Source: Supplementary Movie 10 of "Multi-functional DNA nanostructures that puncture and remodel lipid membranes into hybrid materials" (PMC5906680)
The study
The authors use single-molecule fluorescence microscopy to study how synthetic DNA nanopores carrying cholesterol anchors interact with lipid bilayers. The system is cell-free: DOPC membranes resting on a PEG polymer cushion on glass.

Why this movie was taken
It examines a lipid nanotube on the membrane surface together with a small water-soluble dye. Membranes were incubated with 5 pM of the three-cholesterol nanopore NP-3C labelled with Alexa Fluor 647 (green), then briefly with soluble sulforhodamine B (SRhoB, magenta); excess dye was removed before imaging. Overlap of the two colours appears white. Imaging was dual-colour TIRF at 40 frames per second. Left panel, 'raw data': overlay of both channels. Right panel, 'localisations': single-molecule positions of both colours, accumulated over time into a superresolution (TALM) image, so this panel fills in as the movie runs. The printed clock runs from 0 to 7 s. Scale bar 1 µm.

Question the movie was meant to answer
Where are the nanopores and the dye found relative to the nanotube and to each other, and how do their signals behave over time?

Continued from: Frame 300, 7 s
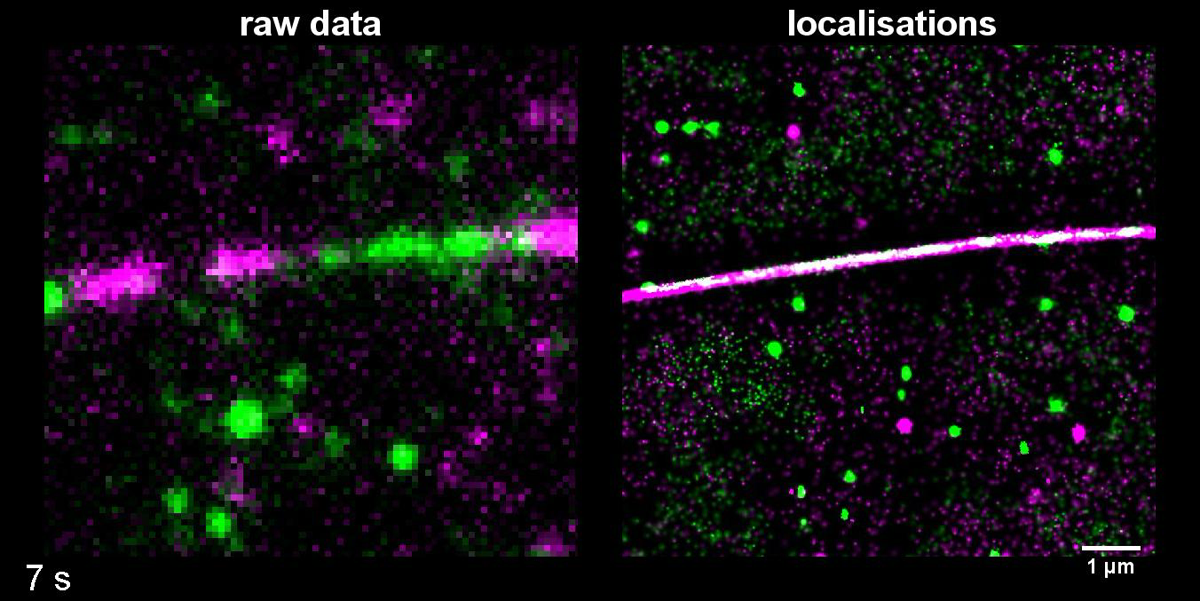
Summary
A lipid nanotube lying on a fluid, cushioned DOPC bilayer acts as a one-dimensional track that retains SRhoB and carries NP-3C; it runs out of view at both sides. At 0 s, after washing, dye occupied most of the visible tube. From 0 to 7 s it formed patches that merged, split and shifted by micrometres within tens to hundreds of milliseconds, which fits random shuttling of retained molecules. Dye largely left the far half around 2 s and again near 3 and 4.5 s, refilling it each time, and still occupied both halves at 7 s. Its total fluctuated without a steady trend, though it was lowest in the last frames.

NP-3C also marked the tube throughout. A few pores held position. One wandered at about 0.2 µm²/s and drifted to the edge of view by 4 s, another slid nearly 1 µm and back around 3 s, and others blurred into lines. The accumulated positions of both species became one narrow line by 1 s and then mostly filled in. On the flat bilayer, bright NP-3C stayed pinned, probably as stuck pores or clusters, fainter NP-3C wandered, and SRhoB appeared as brief, mobile or fixed spots.

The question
The movie answers this partly. It clearly places both species on the nanotube: overlap is visible at 0 s, and by 1 s their localisations share one line about 0.2 µm wide. Overlap there is transient, and at a given point on the tube dye and pore signals fluctuate without measurable correlation, so the two move independently. NP-3C also sits on the flat bilayer, where dye at pores is rare. Raw NP-3C is offset from the dye by up to about 0.4 µm there; after allowing for this, only one contact, from 1.3 to 2.4 s, is sustained. Dye persists without progressive loss. NP-3C signal on the tube falls by roughly a fifth, most in the dye-rich half, and some pinned pores dim, so bleaching and pores moving away probably both contribute.

The movie does not show whether SRhoB fills the lumen or coats the wall, whether NP-3C spans the membrane, or whether dye entered through it. No pore-free control is shown.

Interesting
1. NP-3C is much denser along the nanotube than on most of the flat bilayer (0–7 s), and within the tube dye and pores are complementary: the half with about 1.5 times more dye has roughly half the NP-3C signal or less. Anchors may favour curved membrane, or the tube may simply offer less pinned lipid; crowding, charge repulsion or a change in tube width might separate dye from pores. I am fairly sure of both patterns, not of their causes. Normalising to a lipid dye, across tube diameters and anchor numbers, would test this.

2. Dye fluctuations along the tube relax as if it diffused at very roughly 10 µm²/s, against about 1 µm²/s for the pores and 2–3 µm²/s for mobile dye spots on the flat bilayer. Lipid in DOPC diffuses at about 3 (supported) to 8 µm²/s (free vesicles) (PMC2852847), and free small dyes at hundreds. A lumen pool that often touches the wall would fit, but this is only moderately supported. Faster imaging and tube photobleaching would help.

3. SRhoB lingers at fixed sites 0.5–1 µm from the nearest localised pore, while other spots wander at lipid-like speed, some starting beside the tube. This suggests sticky sites plus mobile adsorbed dye, perhaps exchanging with the tube; other work also reports possible SRhoB adsorption to bilayers (PMC12372433). I am fairly sure of the fixed sites, but exchange is tentative. Pore-free membranes and a less adhesive dye would test it.

4. NP-3C localisations build up in a diffuse patch about 2 µm wide beside the tube between 1 and 7 s. This could be a mobile pore in a loosely bounded region, or several in turn. My confidence is low to moderate; longer single-pore tracking would test it.

